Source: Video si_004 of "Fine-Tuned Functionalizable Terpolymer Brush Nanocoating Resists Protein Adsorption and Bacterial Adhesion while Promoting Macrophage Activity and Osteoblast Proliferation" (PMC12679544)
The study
The authors grow thin polymer brushes of three monomers (CBMAA, HPMAA, SBMAA) on surfaces and test how proteins, bacteria, macrophages and bone-like cells interact with coated and noncoated surfaces.

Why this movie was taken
It is one of three matching movies (noncoated glass, a two-monomer brush, and this three-monomer brush, pCB(20)HP(77)SB(3), 20/77/3 mol % CBMAA/HPMAA/SBMAA). Staphylococcus epidermidis was allowed to adhere for 15 min, to mimic contamination during surgery; J774A.1 murine macrophages (2.5 million per mL) were then introduced into the microfluidic chamber and kept with the bacteria in serum-containing medium at 37 °C. Single panel, bright-field, 40× objective, no fluorescent markers. Methods give one image per minute for 120 min, which fits the 121 frames; no clock or scale bar is visible in the two frames seen, and no structures are labelled.

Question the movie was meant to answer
What shape do the macrophages have on this coating, do they move, and how do they interact with the surface bacteria over time?

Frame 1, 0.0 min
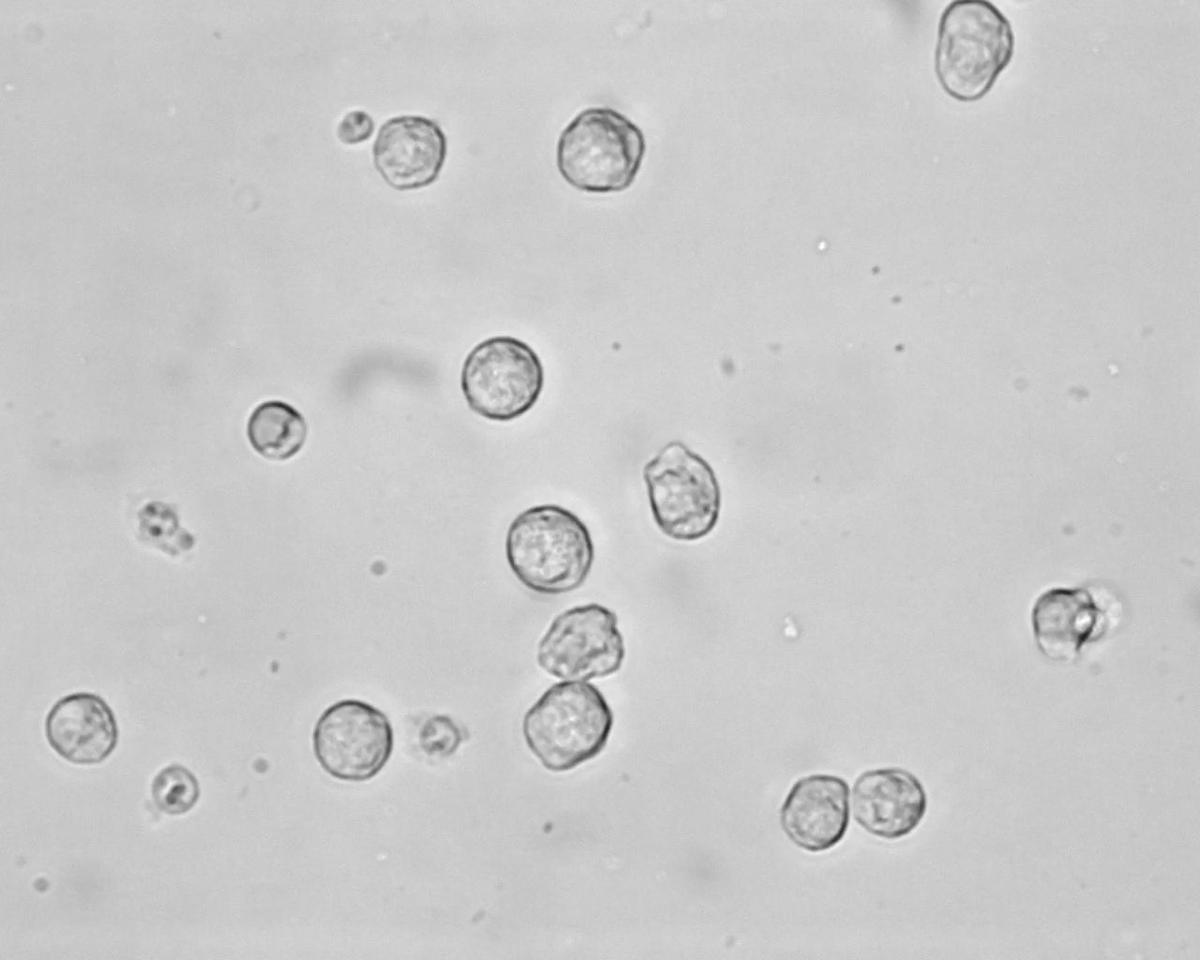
The system is a small contest on an implant-like surface: J774A.1 macrophages have been added to *Staphylococcus epidermidis* that already had 15 minutes to adhere. Macrophages normally grip a surface through integrins and other receptors that bind adsorbed serum proteins, then spread and crawl by pushing out actin-rich protrusions. They recognise staphylococci through bound serum opsonins and cell-wall components, and actin wraps the membrane around them for engulfment. A hydrated brush of this kind is designed to limit protein adsorption, so it may leave macrophages little to hold while also holding bacteria weakly. The movie tests whether they can still move, find bacteria and clear them.

At the start, the macrophages are unspread. Most are round with smooth, sharp margins and no flat lamella, as expected for cells that have just settled; those on noncoated glass in the matching movie also start mostly round, so this cannot yet be credited to the coating. A few already have active or deformed cortices: one bears a blunt bulge, which could be a bleb or an early pseudopod, and another has a ruffled outline. The smaller granular bodies are probably dying cells or fragments, and the cell with a pale blister looks damaged.

Bacteria are scarce here. Only about 25 dark dots lie between the cells, against some 400 on the noncoated glass at the same moment, and some of these may be debris. The brush probably held few cocci, so the macrophages have little to find. No uptake can be judged yet.

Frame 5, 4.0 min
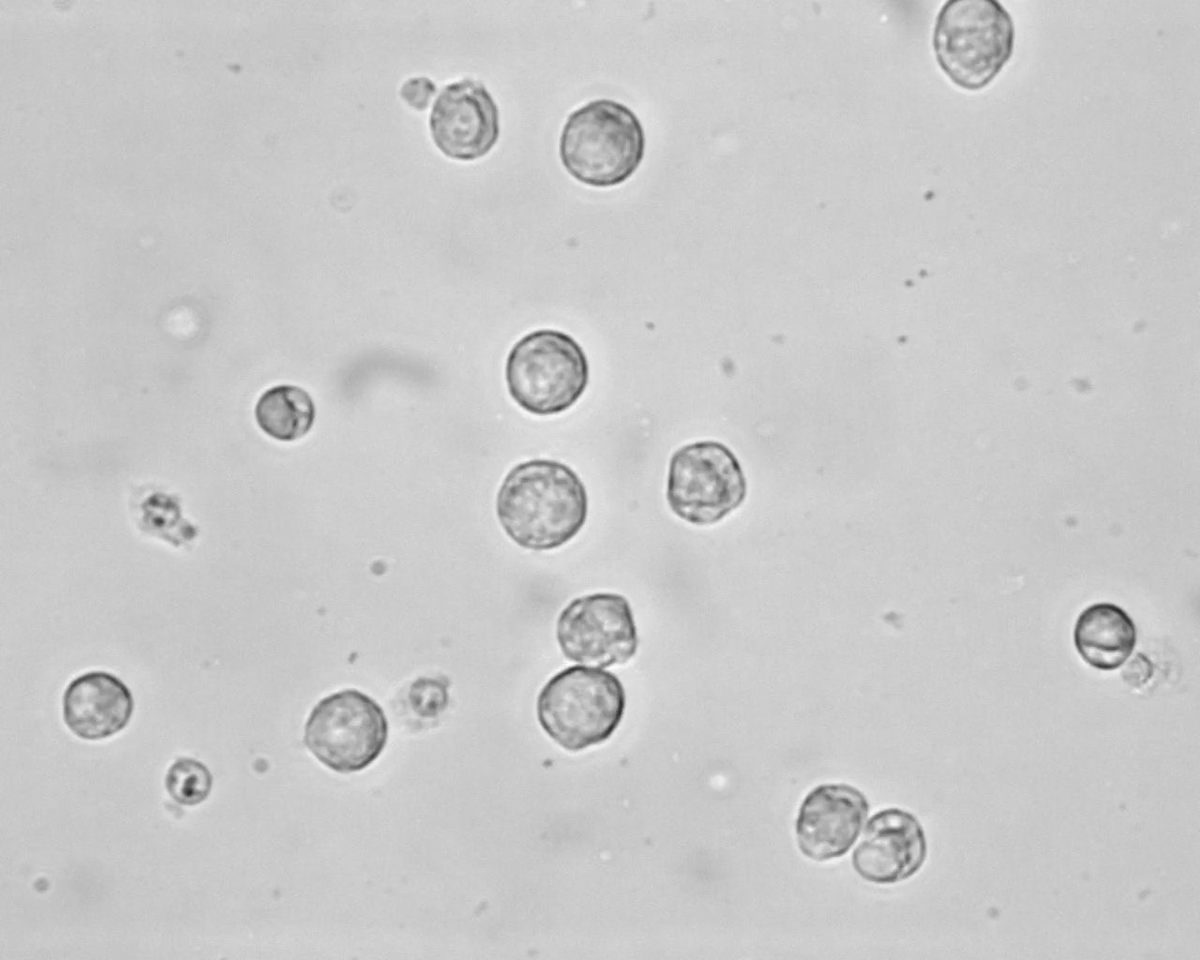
The macrophages remain unspread and appear barely anchored. Several round cells shift by up to about three-quarters of their diameter, roughly 15 µm, in four minutes. They move by different amounts but mostly with the same sideways bias, while a surface-attached granular body moves only about a tenth of a diameter, so stage drift explains little. One central cell steps back and forth, and the touching pair pivots, with no leading lamella. Thermal motion should move a 20 µm sphere less than this, so loosely held cells carried by slow fluid movement left from loading fit better than crawling. That probably means few integrin contacts on the brush, although four minutes is also early for spreading.

Their cortices are still active. The cell with the blunt bulge changes outline repeatedly and is nearly round by 4 min, so the bulge was transient, more like a bleb or unanchored protrusion than a stable pseudopod. The blistered cell deforms, then rounds up beside a small vesicle-like body, perhaps shed membrane. Many candidate cocci also shift, consistent with weak holding, and no uptake is visible.

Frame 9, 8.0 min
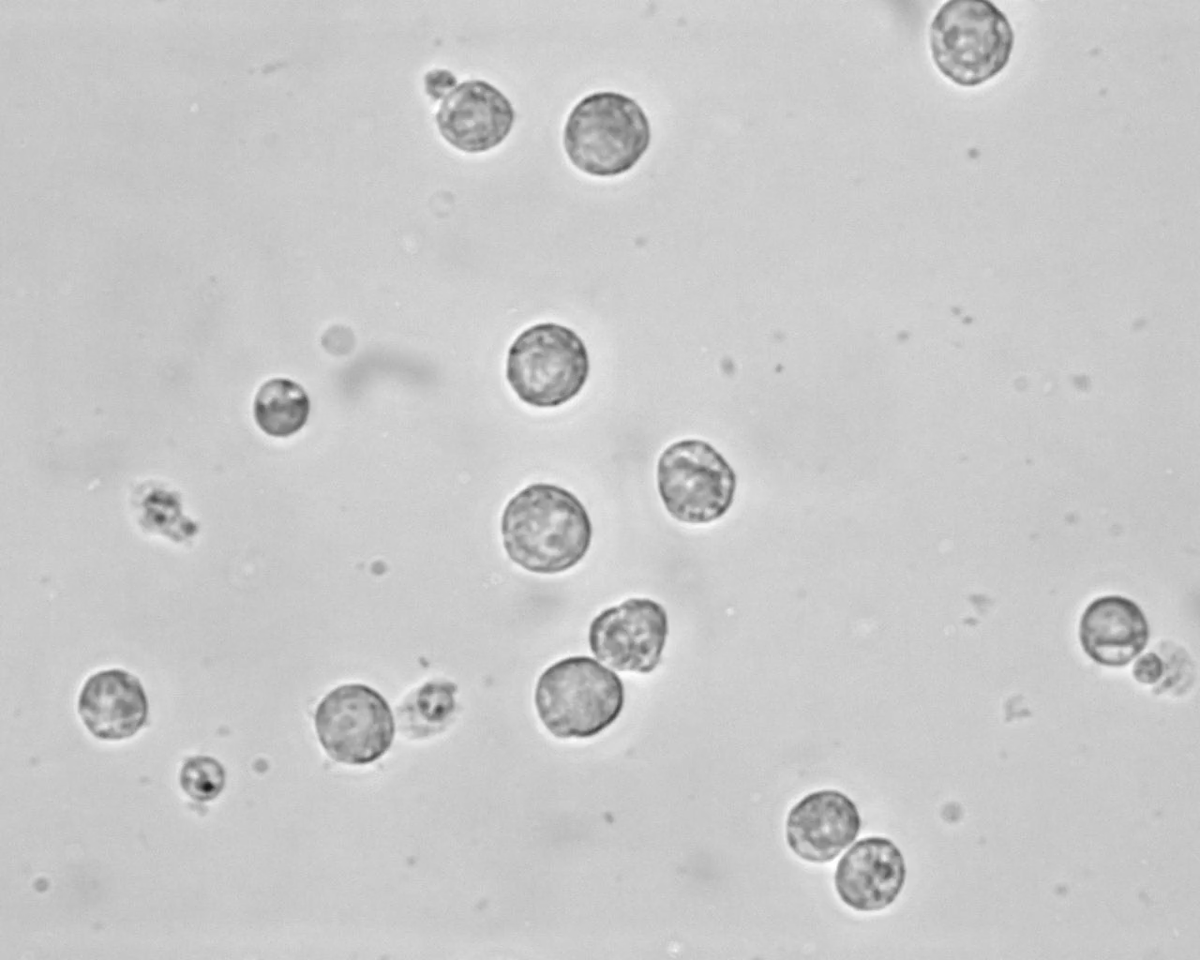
The macrophages still hold each other better than they hold the surface. In both touching pairs the cells pivot without separating: one partner rolls around the other by up to about half a diameter over several minutes, and neither forms a lamella. Contact that persists through rolling suggests that cell-cell adhesion, perhaps with some cortical pushing, outweighs adhesion to the brush. The isolated cells shift by about a third of a diameter or less, still without a leading edge.

Cortical activity is present but does not become traction. The upper cell of the central pair keeps an angular, lobed outline that changes each minute, and the single cell beside this group briefly forms a blunt corner at 6 min, then loses it. Actomyosin is probably deforming these cells without stable integrin anchorage. One macrophage near a granular remnant shows tiny marginal projections, possibly microspikes, and stays beside the remnant without engulfing it.

Some candidate cocci stay fixed while others move; no uptake is visible.

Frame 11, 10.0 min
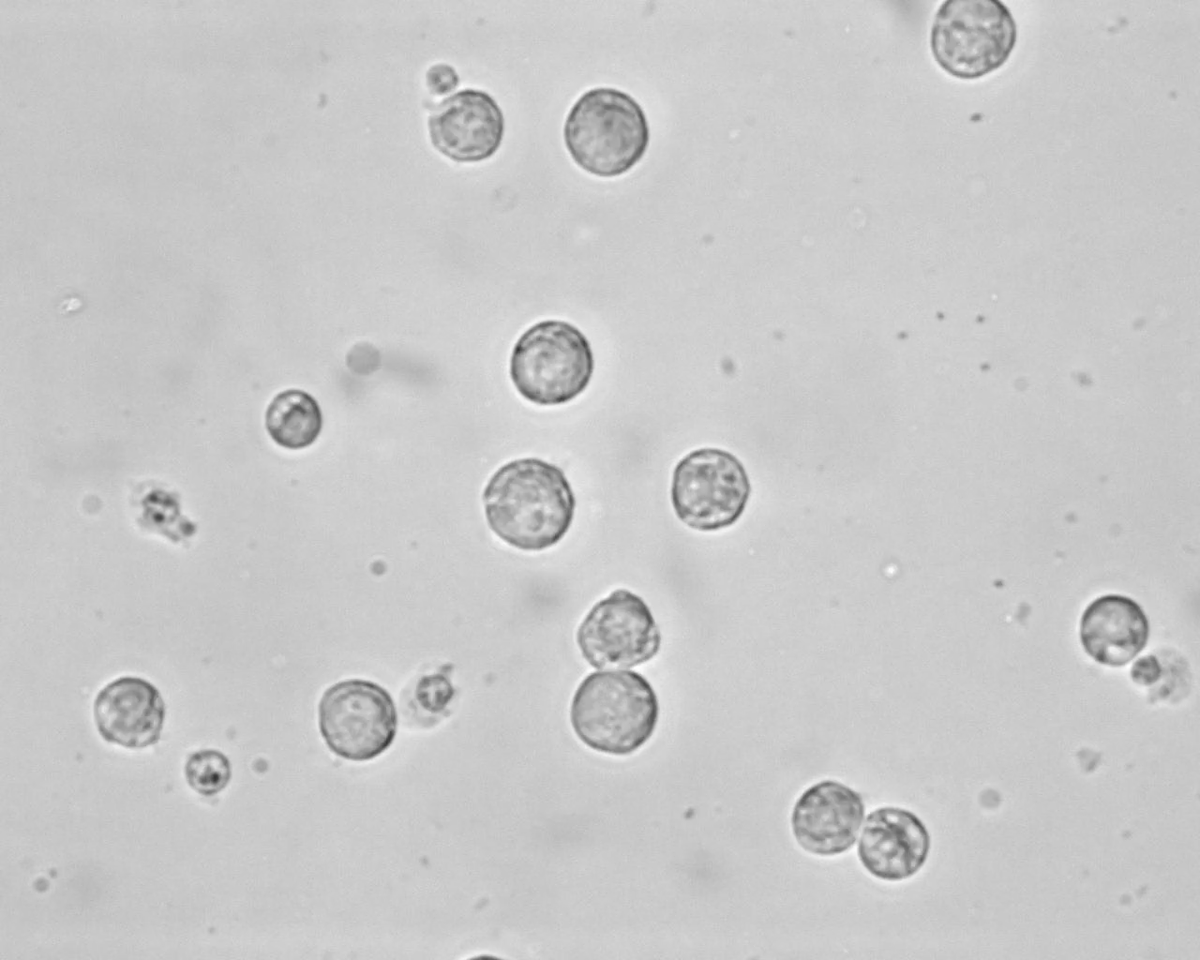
The macrophages' cortices remain active, but still without gaining a grip on the brush. The upper cell of the central pair goes from angular to a lobed outline with small marginal bulges at 9 min, then to a blunt triangle with a knob facing away from its partner at 10 min. Such minute-scale remodelling fits actomyosin-driven blebbing or short, unanchored protrusions. No lamella follows, while the smooth partner swings beneath it by about half a diameter with contact kept. The other pair also pivots intact, supporting cell-cell adhesion stronger than surface adhesion. A lone cell nearby shifts about a third of a diameter without a leading edge.

Some candidate cocci hold their place while others rearrange between minutes, so retention on the brush looks uneven. One dark particle lies just off the margin of the uppermost macrophage at 9 min, and what is probably the same particle is clear of it at 10 min. If it is a coccus, proximity alone did not bring capture; no uptake is visible.

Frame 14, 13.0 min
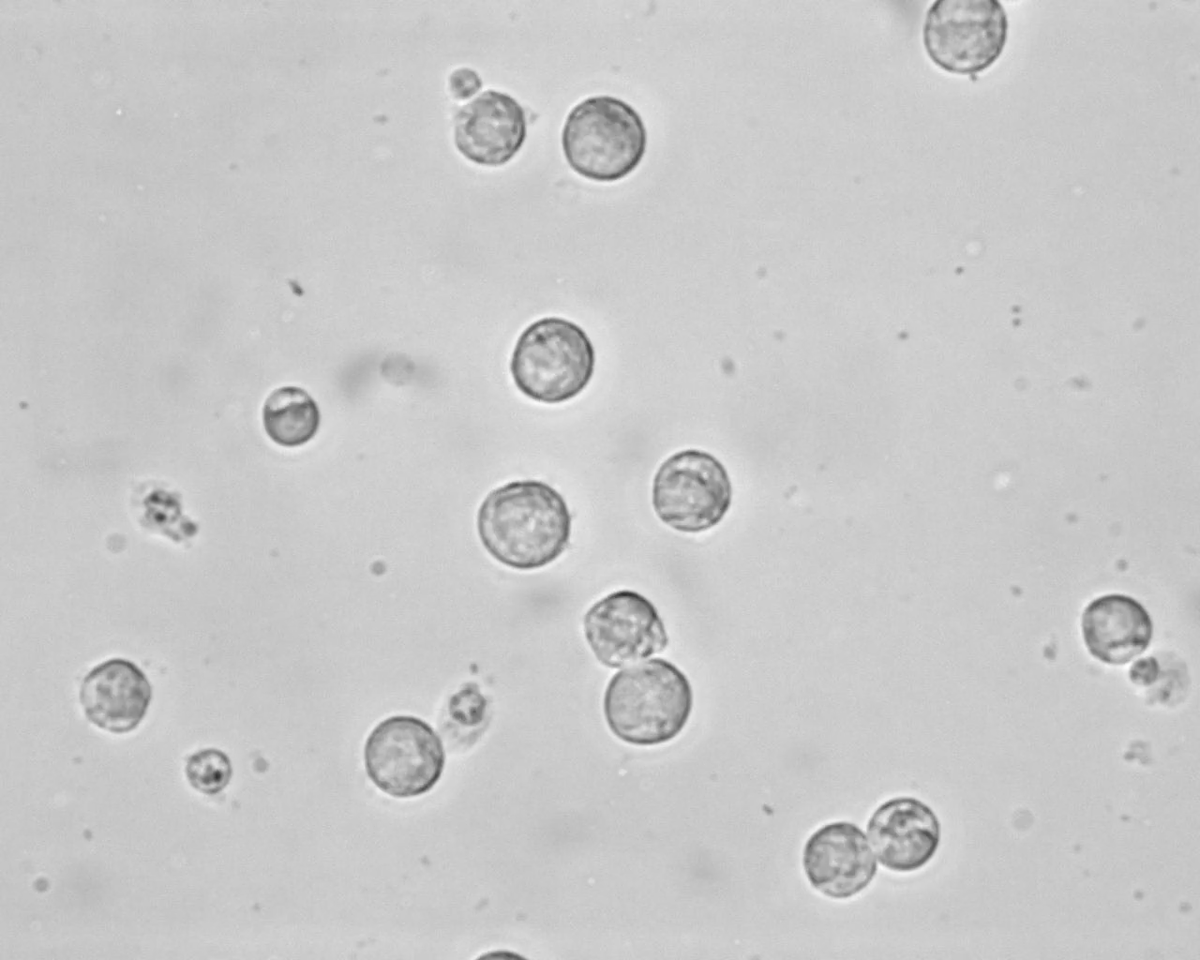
The macrophages still cannot convert cortical activity into grip, but what they touch tends to stay attached. The macrophage beside the granular remnant shifts about three-quarters of a diameter, mostly after 11 min, and the remnant keeps nearly the same distance from it, moving in step between 12 and 13 min. A sticky or membranous tether probably links them, perhaps early recognition of a dying cell, though no cup forms around it. Another macrophage likewise carries its small round satellite body. Neither mover has a leading edge, so passive displacement still fits better than crawling.

In the central pair, the upper cell's knob shrinks by 12 min while small bulges persist near its partner and a corner projects there at 13 min: short-lived protrusions, not spreading. The other pair pivots about 45° without separating.

Several candidate cocci rearrange while one stays fixed. A dark particle, probably the one seen earlier near the uppermost macrophage, now touches its margin; this is contact, not uptake.

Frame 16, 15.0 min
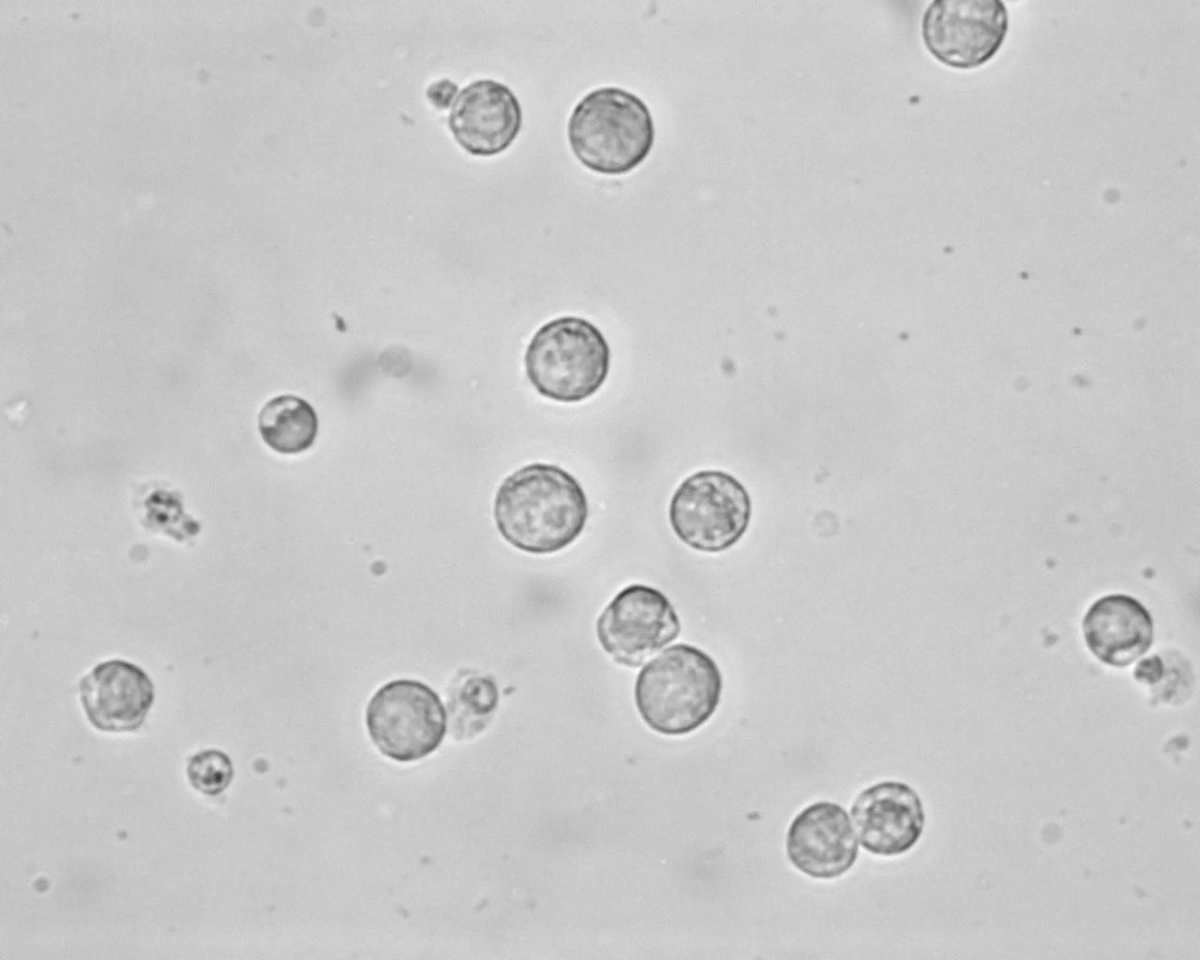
The macrophages still behave as sticky but poorly anchored bodies. The one beside the granular remnant swings by nearly half a diameter while the remnant mostly turns in place, and the two stay touching. This qualifies the earlier "moving in step": they share an adhesive contact that permits rolling, and no cup has formed. The other macrophage's satellite also rolls around it without detaching. The lower pair travels together, and the central pair pivots slightly.

In the upper cell of the central pair, the corner gives way to several bulges at 14 min, then a pale, granule-poor rim by 15 min. This fits blebbing, probably as actomyosin pressure lifts membrane from the cortex, rather than spreading.

Many loose particles shift in a broadly similar direction past fixed ones, suggesting slow flow. The candidate coccus at the uppermost macrophage is no longer at its margin; a similar particle lies about half a cell diameter away. If it is the same one, contact did not lead to capture.

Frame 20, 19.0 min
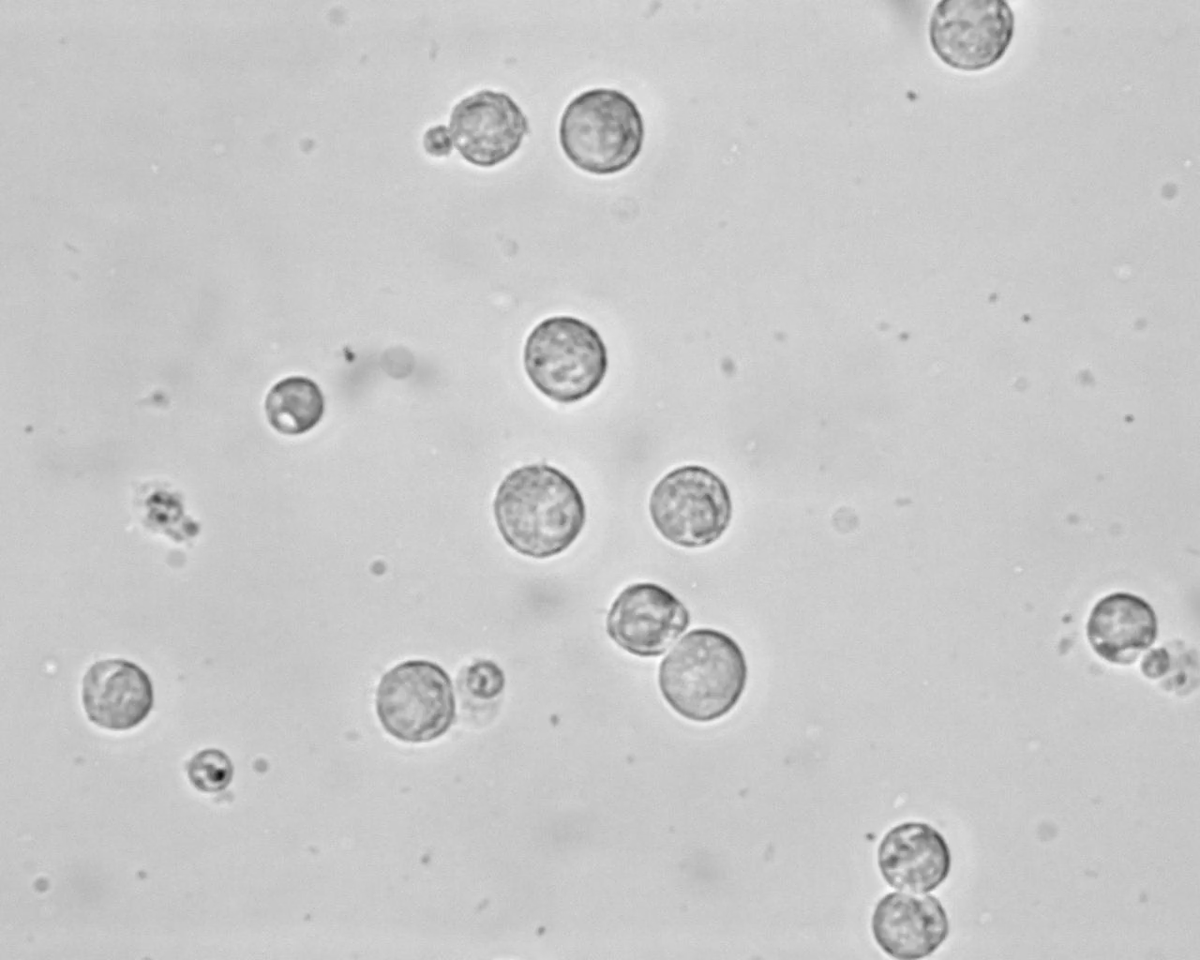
The macrophages remain round and weakly anchored 19 minutes in, and the lower pair now shows best how little holds them. Between 16 and 17 min it swings by about 50°, then turns further, ending almost a quarter-turn from its 16 min orientation and about one cell diameter from where it was at 15 min. The two cells never separate. A pointed corner on one partner at 16 min is gone a minute later and leaves no lamella, so flow or rolling explains this better than crawling, although a cortical push could contribute.

The satellite body rolls about 45° around its macrophage, which gains a scalloped margin by 19 min, probably from small ruffles or blebs. In the central pair, the upper cell draws in most of its pale rim and becomes rounder, keeping one small bulge beside its partner, as expected of retracting blebs.

A candidate coccus stays near the lower pair's upper cell from 17 to 19 min and ends just off its margin. No cup or uptake is visible.

